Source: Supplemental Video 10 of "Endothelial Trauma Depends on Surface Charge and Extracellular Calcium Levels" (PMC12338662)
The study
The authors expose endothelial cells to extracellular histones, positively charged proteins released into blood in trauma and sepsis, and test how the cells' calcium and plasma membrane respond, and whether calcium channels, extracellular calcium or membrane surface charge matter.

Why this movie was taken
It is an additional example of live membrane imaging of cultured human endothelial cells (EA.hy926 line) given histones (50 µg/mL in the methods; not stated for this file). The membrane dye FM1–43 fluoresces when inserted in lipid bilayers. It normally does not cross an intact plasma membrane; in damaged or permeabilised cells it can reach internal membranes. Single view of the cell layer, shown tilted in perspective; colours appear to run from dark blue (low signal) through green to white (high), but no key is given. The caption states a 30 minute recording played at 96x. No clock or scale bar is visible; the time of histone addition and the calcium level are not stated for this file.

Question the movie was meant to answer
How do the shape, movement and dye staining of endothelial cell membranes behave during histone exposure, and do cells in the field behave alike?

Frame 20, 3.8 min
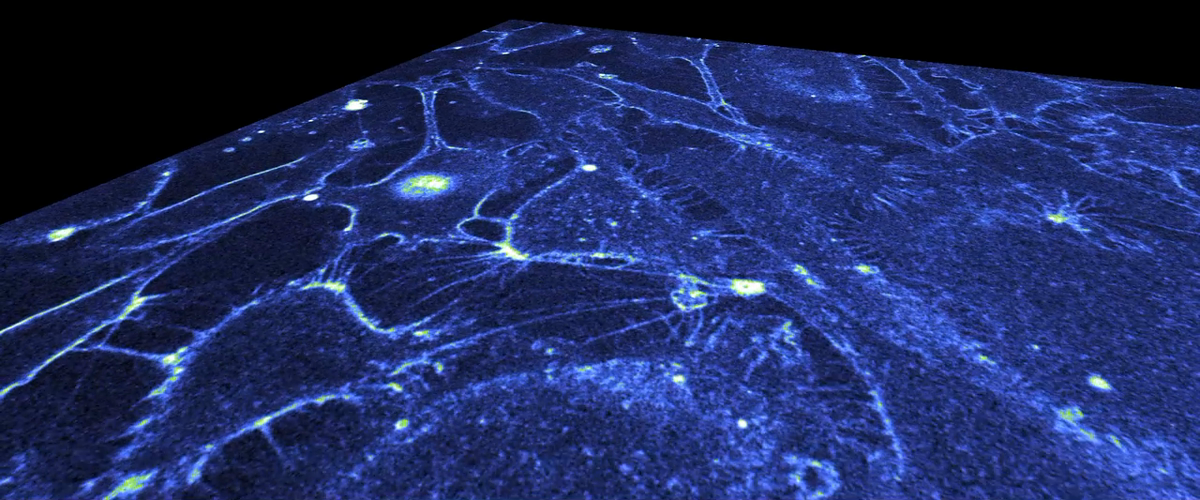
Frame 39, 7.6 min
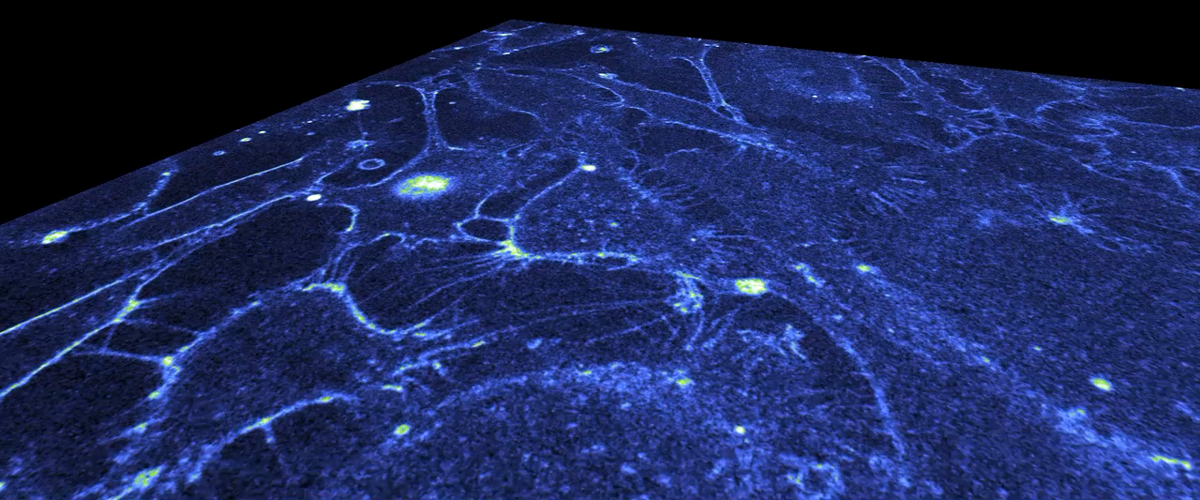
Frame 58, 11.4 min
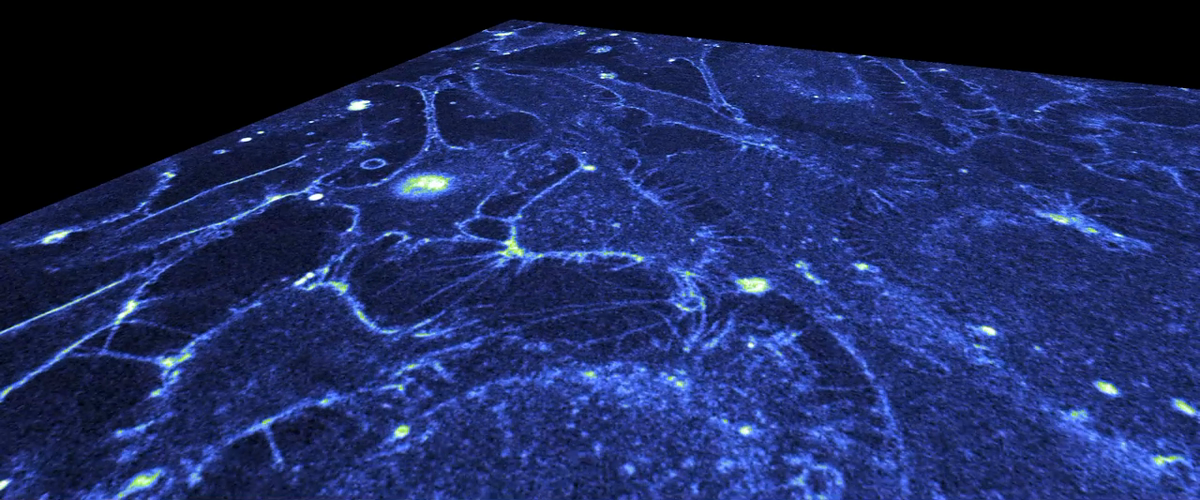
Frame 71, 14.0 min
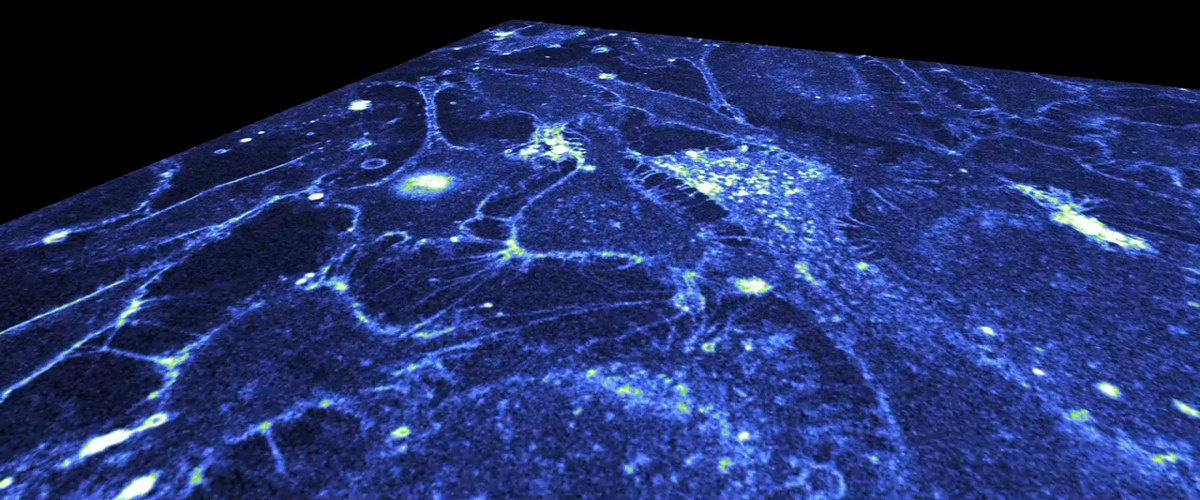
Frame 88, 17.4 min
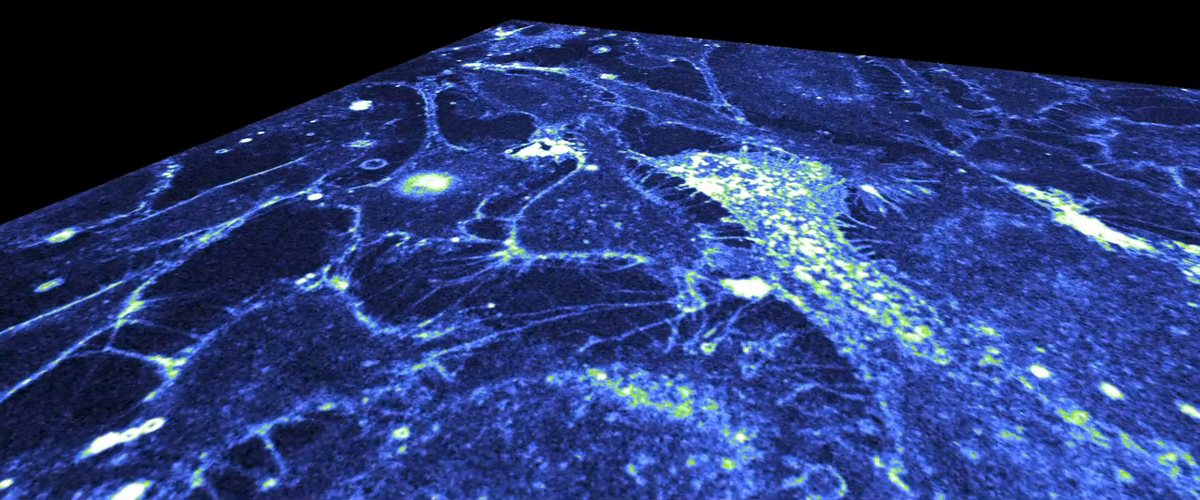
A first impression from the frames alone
The ragged FM1-43 mass erupts where the cell had been ruffling most actively. Seen: bright curled folds appear here at about 1 to 2.4 min and keep reshaping to about 8 min. The zone then turns granular, small rings sit there from about 16 min, and the dense mass forms there from about 21.4 to 24 min. Inference: a site of active cortex and membrane turnover may be predisposed to later local injury or to a burst of membrane delivery, perhaps through surplus membrane, more histone binding or local calcium entry. With one site, coincidence is possible.

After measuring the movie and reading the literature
Dye floods a cell lobe that ruffled earlier
In one histone-treated endothelial cell, membrane dye abruptly flooded an edge lobe that had stopped ruffling about eight minutes before, but only 1 of 5 ruffling patches examined in two recordings did this, so a link between ruffling and dye entry is not shown.

The test that the claim needs, ruffled against unruffled edges in many independent fields, cannot be run on these files. The one independent ruffling field available came out against it. By eye, 1 of 5 ruffling patches became a dense dye mass: one of two in the main movie and none of three in Video 7.

The observation itself holds. A foreground endothelial cell has a lobe facing a dark gap. From about 0.6 min bright curled folds form along its rim and keep reshaping. The four most active blocks of 1121, after correcting for perspective, all lie on that rim. Ruffling fades by about 13 min, not 8. Rings sit in the lobe from about 14 min. At 20.8 min a new bright dot appears behind the rim. At 21.6 min the lobe brightens abruptly and stain advances inward over about 2 min, while its outer edge stays at the lobe margin. The mass fills the lobe that the ruffles had outlined. The unchanged neighbouring gap and the absence of an encoding jump argue against drift or display effects.

The predisposition reading is not supported. The match is to the lobe rather than to the folds: stain starts behind the rim, which ends dimmer than the core. Elsewhere in the field, row-normalised activity does not track staining (Spearman 0.04). In Video 7 the most active tenth of blocks gained less than the rest, 33 against 49. Some measurements point the other way: raw correlations of 0.25 to 0.35 in three recordings, a brightness-corrected 0.16 in the main movie and 0.32 in Video 11, and moderate brightening of one Video 7 ruffle patch beside an already stained region. Perspective, brightness and blebbing could produce these, but a weak link remains possible.

The best reading is a local dye hot spot in a protrusion. Its cause, whether breach, vesicle contact or ruptured macropinosome, is untested. The paper already describes such hot spots, some confined to protrusions, and possible triggering by vesicle contact. It shows ruffling as a separate pattern (Figure 4) and suggests that ruffling cells are non-sentinel cells. No link between a ruffle site and a later hot spot was found in the text and figures read, or in six searches.

What is left as new is one cell that ruffled and later took up dye in the same lobe.

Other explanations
1. Ruffling predisposes the site. For: the mass fills the lobe with the field's strongest ruffles, and weak positive correlations above. Against: 1 of 5 patches, no repeat in Video 7, onset behind the rim. About 15%.
2. Ruffles made macropinosomes (the rings) that later ruptured or fused. For: rings sit in the lobe as ruffling ends and brighten at frames 109-110. Against: the first riser is a separate new dot, and the main ring was steady for about 8 min; fold-to-ring was not tracked. About 10%.
3. A different thin cell or debris on top. For: sharp lower-right boundary. Against: the edge follows the ruffle outline and stain spreads continuously towards the same cell's perinuclear arc. Cell identity was not proved. About 5%.
4. Display, drift or focus artefact: unlikely; local change, gap unchanged.

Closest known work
Nearest, and the only paper opened: PMC12338662 (source). Same: hot spots in protrusions that spread, ruffles at edges. Different: it does not link the two and suggests ruffling cells are unaffected ones. Left as new: one cell whose ruffling lobe later became a hot spot. Seen only as search excerpts, not opened: PMC8355319 (ruffles form macropinosomes; bears on the rings), PMC4320108 (local lamellipodia and the endothelial barrier; opposite sense), PMC7794472 (peptide entry depends on membrane curvature; a conceivable mechanism, other molecule). Six searches returned no test of ruffle sites against later dye entry; that is not proof of absence.

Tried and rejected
Field-wide activity against gain: raw 0.25; row-normalised 0.06 with and 0.04 without the mass; divided by brightness 0.16 without the mass. Other marginal dye sites at (1115,232) and (540,142) sit on filopodia-rich or thin edges, not on clear curling ruffles. Video 11 was set aside as a ruffle test because its activity includes blebs and staining under way, although its correlations are positive. Video 4 was not counted as a repeat because it shows what appear to be the same cells. Tests the claim needs and that could not be run: scoring many ruffled and unruffled free edges across independent fields, actin and labelled-histone imaging, and ruffle inhibition.

